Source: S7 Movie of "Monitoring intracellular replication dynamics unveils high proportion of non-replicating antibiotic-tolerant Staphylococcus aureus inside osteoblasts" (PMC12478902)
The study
The authors infect MG63 cells, a human osteoblastic line from an osteosarcoma, with Staphylococcus aureus and follow the bacteria inside single host cells by automated spinning-disk confocal microscopy, comparing strains and antibiotic treatments.

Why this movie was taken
It is one of the single-cell examples from the comparison of strains, here the clinical bone and joint infection isolate BJI019; no antibiotic treatment is mentioned for it. Host cells are labelled with CellTracker Red (red). Bacteria express GFP constitutively (green); the GFP area is used as a measure of bacterial population size. They were also stained before infection with eFluor-450 (blue), a dye that is halved at each division. Bacteria and cells were co-incubated for 2 h at 8 bacteria per cell, then lysostaphin was added, and kept in the medium, to kill extracellular bacteria; this is time zero. Single merged panel, one image per hour, clock printed in hours post-infection (hpi), from 1 to 24 hpi. Scale bar 10 µm.

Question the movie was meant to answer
How do the green and blue bacterial signals in an infected cell, and the host cell itself, behave over the day after infection?

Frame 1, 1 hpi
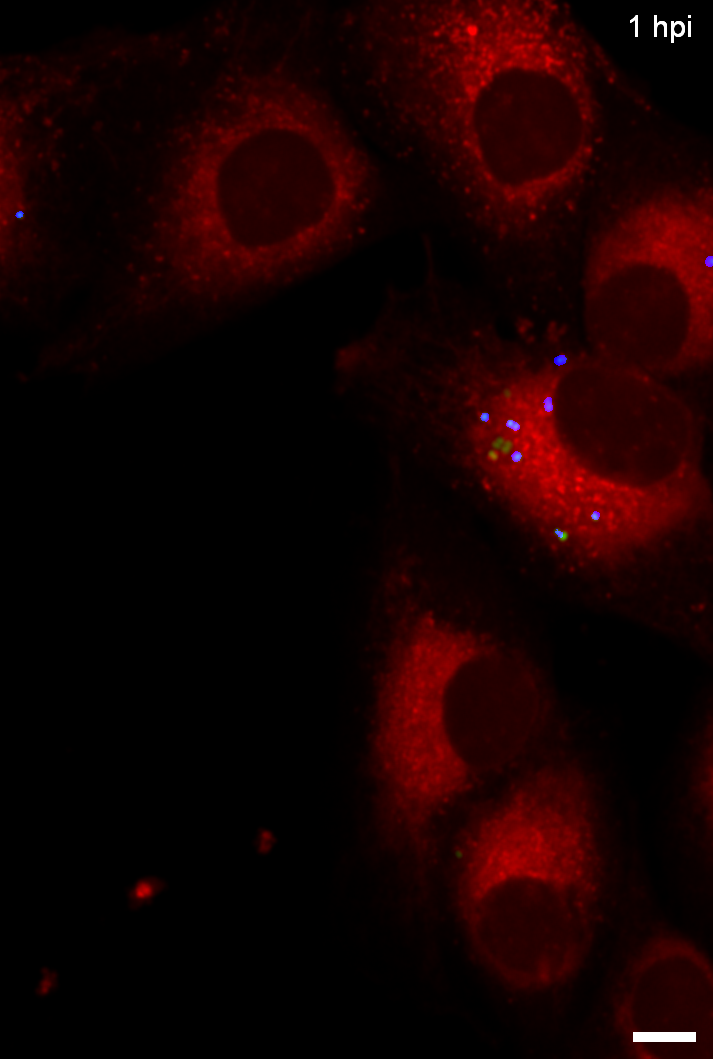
Osteoblasts are not professional phagocytes, but they do engulf *S. aureus*. In other work this happens mainly through bacterial fibronectin-binding proteins, which use fibronectin as a bridge to α5β1 integrin and bring the bacterium into an endosome that matures toward a lysosome; the fibronectin fibrils around osteoblasts keep uptake low (PMC8524341). Inside, the bacterium may be killed, persist, multiply, or break out into the cytosol. Lysostaphin cuts the pentaglycine bridges of staphylococcal walls outside the cells, so later growth should come largely from internalized bacteria. The two labels help separate these fates: dividing bacteria keep making GFP but halve their eFluor-450, whereas non-dividing ones should keep the dye.

At 1 hpi uptake is very uneven. One MG63 cell holds about ten bacterial spots, scattered singly or in small groups through the cytoplasm beside its nucleus, while its neighbours show one or none. Most spots still carry eFluor-450, so these bacteria have probably divided little since staining; the movie shows the dye only as above or below a cut-off, so it cannot count divisions. A few show weak GFP and no dye; they may have already divided, stained poorly, or be damaged. Spots with dye but little GFP could be dying bacteria, though one image cannot settle this. The host tolerates the load so far: it is spread, with an intact nuclear outline and CellTracker retained in granular cytoplasm like that of its neighbours.

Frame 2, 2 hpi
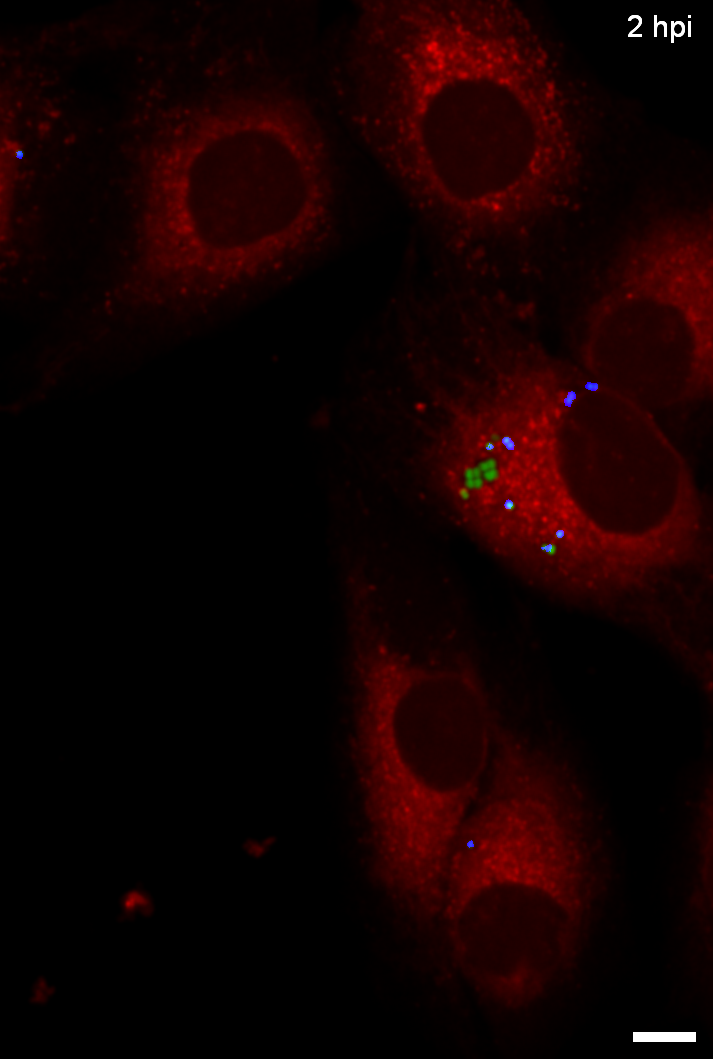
One small group of bacteria has begun multiplying inside the heavily loaded osteoblast, while the others have not visibly followed. About three weakly GFP-positive, dye-poor cocci have become a compact cluster of roughly seven or eight, brighter in GFP and without detectable eFluor-450. Its tetrad-like packing fits *S. aureus* biology: successive division planes are perpendicular, and daughters stay attached for a time. The increase implies a little over one doubling in the hour, though a focus shift may have revealed some cocci. This makes damage an unlikely explanation for that group's weak GFP at 1 hpi. Its brightening may reflect active synthesis, or a less acidic surrounding, since acid dims many GFPs; the frames do not show whether it lies in a vacuole or the cytosol.

Elsewhere in the same cytoplasm, dye-positive bacteria remain single or in pairs, so fates already differ within one host, perhaps because compartments differ. The host stays spread with an intact nucleus, showing no visible damage from this early growth.

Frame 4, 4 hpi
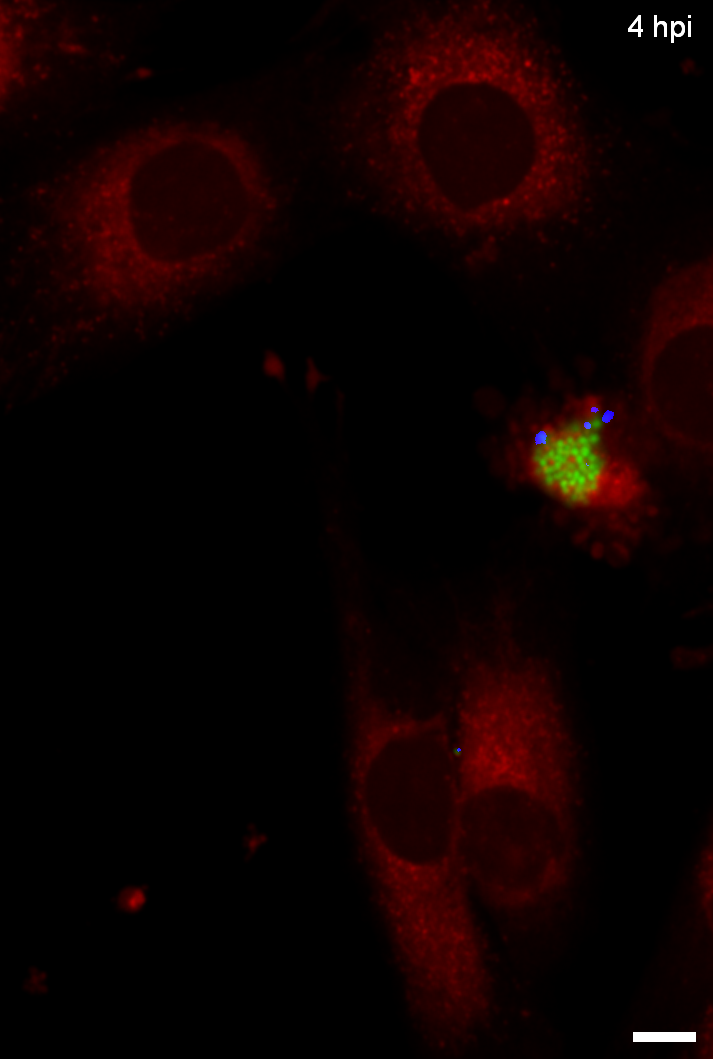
The heavily infected osteoblast has collapsed, apparently dying within an hour after a burst of bacterial growth. At 3 hpi it was still spread with a clear nucleus, although the dye-poor cluster had grown from seven or eight cocci to about thirty, roughly two doublings in an hour. By 4 hpi the cell has shrunk around a larger, brighter bacterial mass, lost its recognizable nuclear outline, and is ringed by blebs. This looks like apoptosis-like or lytic death rather than mitotic rounding. CellTracker remains in the remnant, so its contents have not all leaked out. Intracellular toxins are the likely cause: in MG-63 cells killed by community MRSA, phenol-soluble modulins contribute whereas alpha-toxin appears not to (PMC3653922), and in epithelial cells the protease staphopain A kills once bacteria reach the cytosol (PMC8443034). The frames cannot identify which acts here.

The bacterial area has grown by about a third since 3 hpi; cocci now sit closer together partly because the host contracted, so neither packing nor area gives their exact number. A few bacteria at the mass's edge keep eFluor-450, so they have probably still divided little. Neighbours stay spread, suggesting that death follows this cell's own bacterial load.

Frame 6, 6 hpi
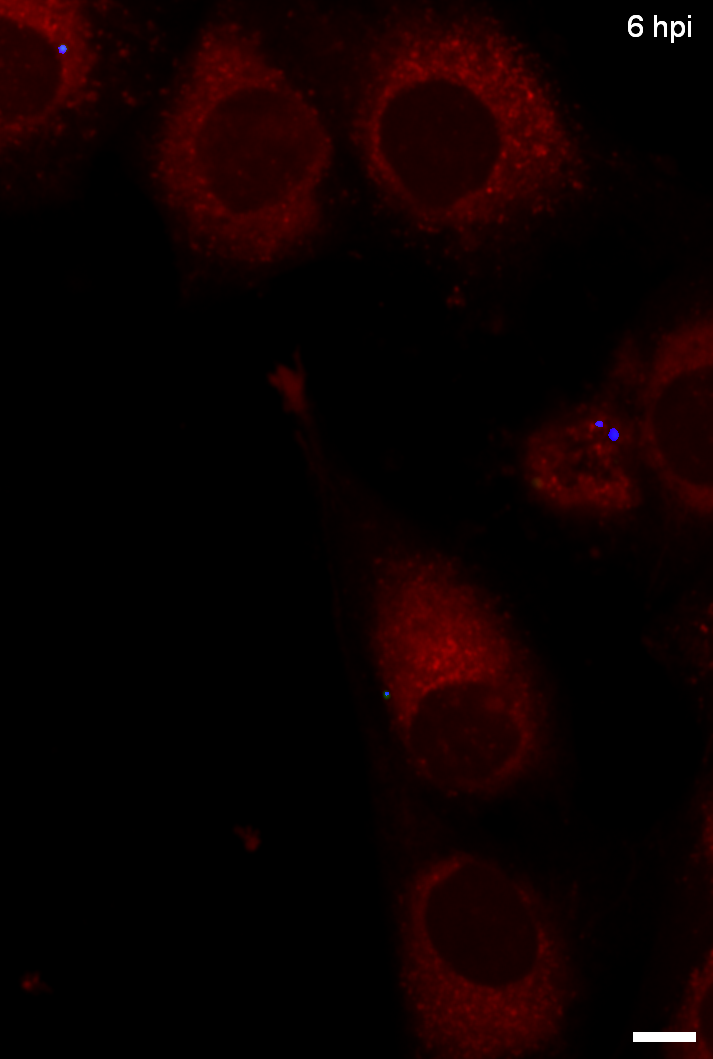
The dead osteoblast has stopped sheltering its bacteria, and the replicating population is lost within an hour. By 5 hpi the GFP-bright mass is gone, while a flatter, dimmer CellTracker remnant stays in place, pitted with small dark gaps that may be where cocci sat. The likely sequence is that the host membrane became permeable, lysostaphin entered, and the cocci lysed and released their GFP. Dispersal or a focus shift could contribute, but in-place dye spots argue against these alone. The GFP still present at 4 hpi suggests the collapsed cell was then still keeping the enzyme out.

Two eFluor-450 spots persist on the remnant without clear GFP. If the dye is bound to bacterial protein, it could outlast viability, so these may be corpses rather than dormant survivors.

Neighbours stay spread and keep migrating, with no sign of new infection. Two of them, the elongated osteoblast and the uppermost one re-entering the field, each retain a single coccus positive for both labels, apparently not dividing.

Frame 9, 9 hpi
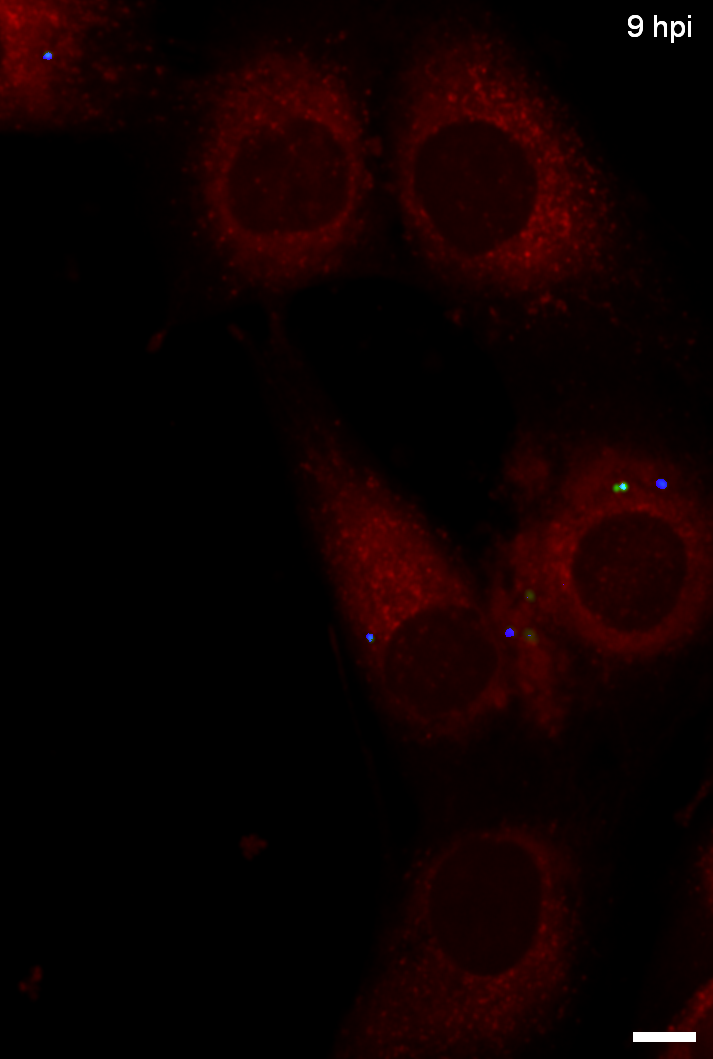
A neighbouring osteoblast takes over the dead cell's place, and may have taken up part of its contents. By 7 hpi the pitted remnant is no longer distinct and the neighbour's granular cytoplasm covers the site; by 9 hpi its nucleus has moved in close by. It could have engulfed the debris, as non-professional phagocytes can do, but the remnant may instead have detached or been covered.

From 8 hpi this cell carries a GFP-bright pair beside its nucleus, along with dye-positive spots and blurred, weak GFP spots that travel at its margin. The pair came into view from outside the frame, so it could be an older infection: the same cell already had a dye-positive spot on its far side at 1 hpi. Only one coccus of the pair shows eFluor-450; since the dye is displayed only above a cut-off, a small difference between sisters would be enough. By 9 hpi a second, dye-positive spot with weak GFP lies near the pair. The weak GFP spots at the margin, one of them already at the remnant's site at 7 hpi, may be degraded bacteria in lysosomes, or out of focus.

No new burst follows: the pair remains two, and single bacteria in two other cells stay single. All these hosts remain spread with intact nuclei, so low, non-expanding loads are tolerated so far.

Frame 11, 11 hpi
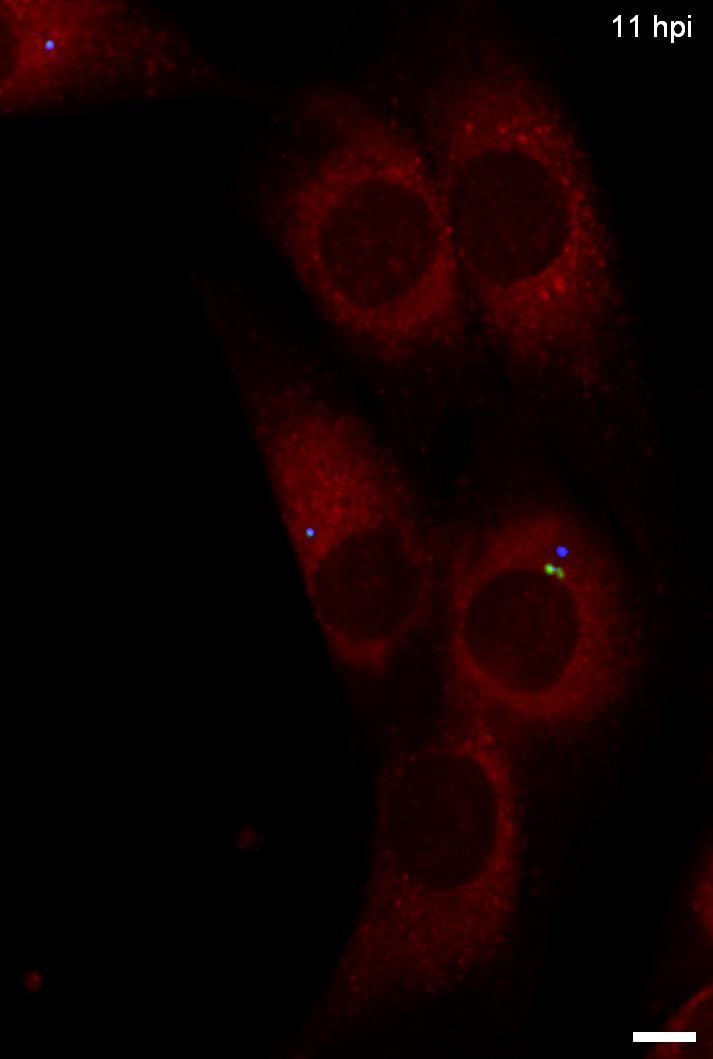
A second bacterial population may be starting to grow, slowly, in the osteoblast that moved into the dead cell's place. Its perinuclear pair lengthens by 10 hpi and looks like about three or four cocci by 11 hpi, so at most about one doubling in two hours, far slower than the earlier burst; rotation of overlapping cocci could mimic part of this. The region still showing eFluor-450 has shrunk to a small patch between GFP-bright cocci, as expected if division is taking the dye below the display's cut-off.

The nearby dye-positive spot carries weak GFP at every time point since 9 hpi, with no lasting gain, and adds no partners. This fits an inactive bacterium, or two overlapping ones, better than a corpse that has lost its GFP. The weak GFP spots at this cell's margin fall from two to one, then none, along with the lobed material around them, suggesting debris being degraded, shed or carried out of focus.

Single dual-labelled bacteria in two other hosts still do not multiply. All hosts keep intact nuclei and migrate closer together.

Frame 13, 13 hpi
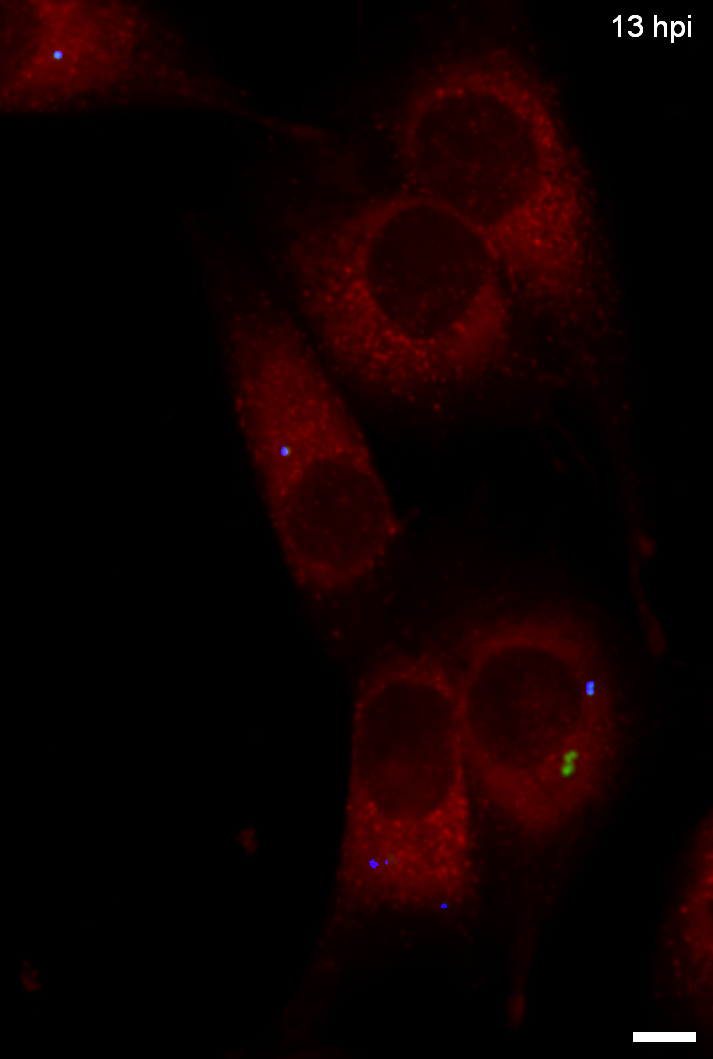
The slowly growing population and its dye-positive neighbour now occupy separate places in the same osteoblast, probably in different compartments. Both shift around the nucleus, but unequally, so they end about 12 µm apart; independent vesicle transport is likely, with host or nuclear rotation contributing. The GFP-bright group loses its last detectable eFluor-450 by 12 hpi and looks like four or five cocci by 13 hpi. Growth remains modest, with nothing like the early burst.

The dye-positive spot, weakly GFP-positive since it came into view, brightens somewhat and by 13 hpi resolves into a pair about 2.5 µm long. It may be alive and have divided at most once, but the area covered by dye has not changed since 9 hpi, so a pair that was overlapping before and has now rotated could give the same view.

The adjoining osteoblast now shows three small dye-only spots. These may be bacterial debris moving into focus or newly acquired, and do not demonstrate new infection. Single dual-labelled bacteria in two other cells stay single, and the hosts remain spread with intact nuclei.

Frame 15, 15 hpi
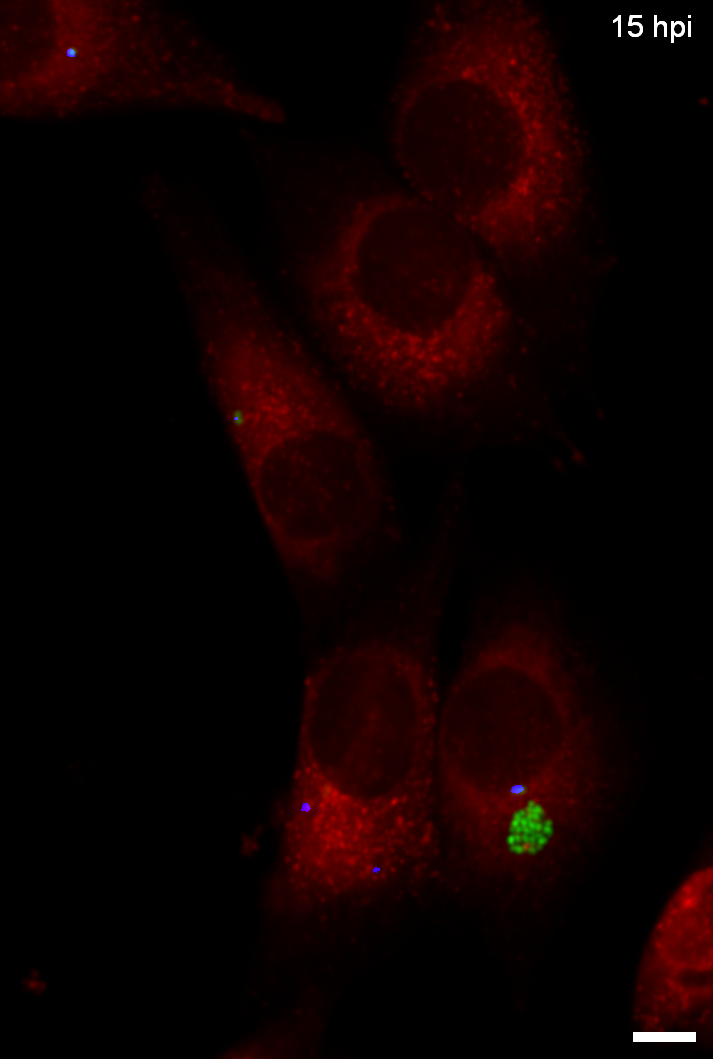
The dye-poor bacteria have ended their slow phase and entered a second burst, so the modest growth up to 13 hpi was a lag. The group grows from four or five cocci to roughly eight by 14 hpi, then to about thirty packed cocci by 15 hpi. Its GFP area doubles in the first hour and rises more than threefold in the second, nearly the peak rate before the first host died, though focus and overlap make the counts approximate. Escape to the cytosol, or a vacuole becoming less restrictive, could explain the acceleration; no label shows either.

The dye-positive pair now lies within a few micrometres of this mass yet keeps its eFluor-450 and remains a pair. Sharing a host, and now a neighbourhood, does not make it grow, so its own compartment or physiological state probably restrains it.

The host stays spread with an intact nucleus, although a similar load preceded the first collapse by an hour. In the elongated neighbour, the single coccus's dye patch shrinks to a trace while its GFP outline lengthens to about 2.5 µm, which suggests a first division without yet resolving daughters. At 14 hpi only, one coccus bright in GFP with dye and one spot with dye but little GFP sit beside debris at the adjoining osteoblast's outer edge. They may be drifting or attached outside it; nothing grows there afterward.

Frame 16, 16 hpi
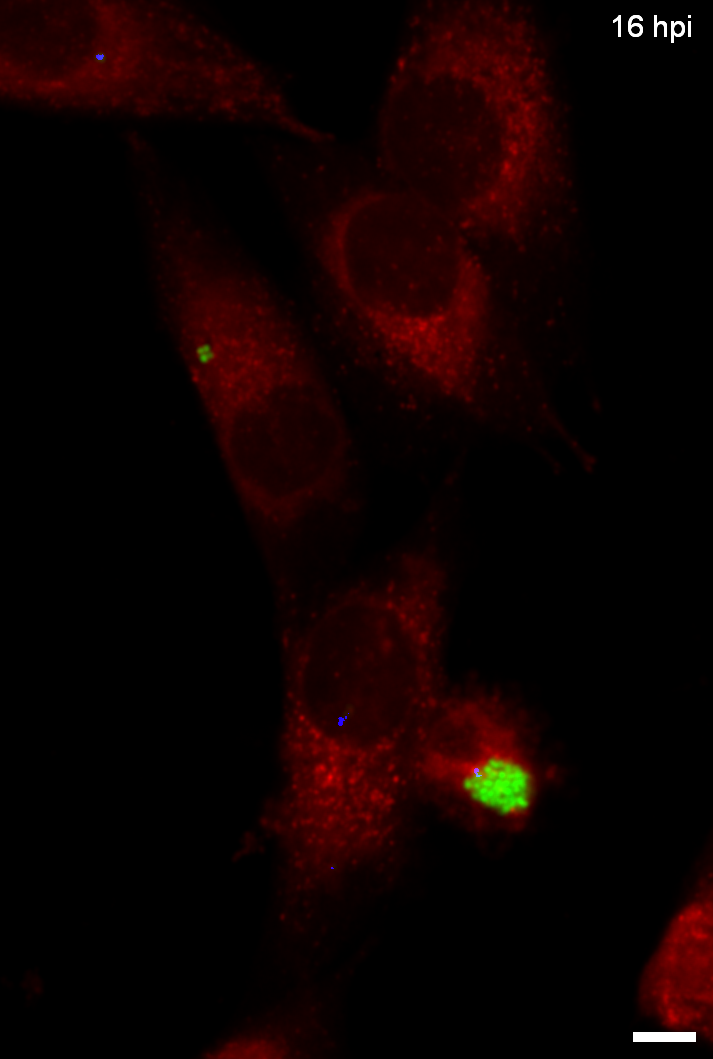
The second burst has now ended as the first did: the host osteoblast collapses within an hour of carrying about thirty cocci. It pulls in around the bacteria, its margin becomes ragged with bleb-like projections, and its large nuclear outline shrinks to a dim, indistinct area. This repeat strengthens the link between bacterial growth and death, probably through secreted toxins, while the touching neighbour stays spread. The mass grows by about 60% in area but more than doubles in total GFP; more cocci, stacking in the contracted cell and higher GFP per bacterium could all contribute. Its persistence suggests lysostaphin is still largely kept out. A small eFluor-450 patch remains at its edge, where the dye-positive pair lay, so those bacteria apparently never joined the growth.

In the elongated osteoblast, the long-dormant coccus has become a GFP-bright tetrad without detectable dye. That supports reading its dye loss at 15 hpi as the onset of division, and shows that a bacterium can resume growth after many hours of apparent inactivity.

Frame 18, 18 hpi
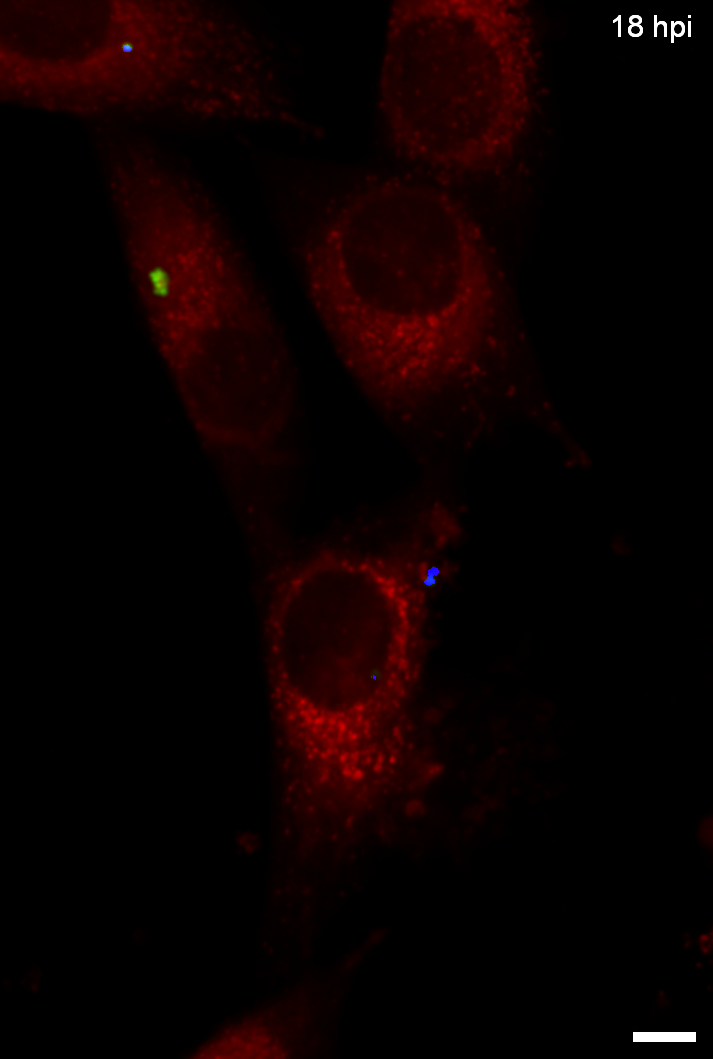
The second dead osteoblast now loses its barrier, and its bacteria are destroyed as in the first death, this time with an intermediate stage visible. By 17 hpi its CellTracker is almost gone, and the packed GFP-bright mass has become a faint haze around a few dim cocci; by 18 hpi only weak debris remains. This haze supports my earlier proposal: the host membrane ruptures, lysostaphin enters, and cocci spill their GFP. Detachment or defocus could add to the loss.

In the elongated osteoblast, the tetrad becomes a compact group of perhaps eight cocci by 17 hpi, then enlarges only slightly. It may be in a slow phase like the one before the second burst; its host stays spread and migrates.

A dye-positive clump with only weak GFP now lies at the adjoining cell's edge, beside blebby debris. Dye cannot increase through growth, so it was probably moved, gathered or refocused; its origin is untraceable. The uppermost host's dual-labelled coccus remains single.

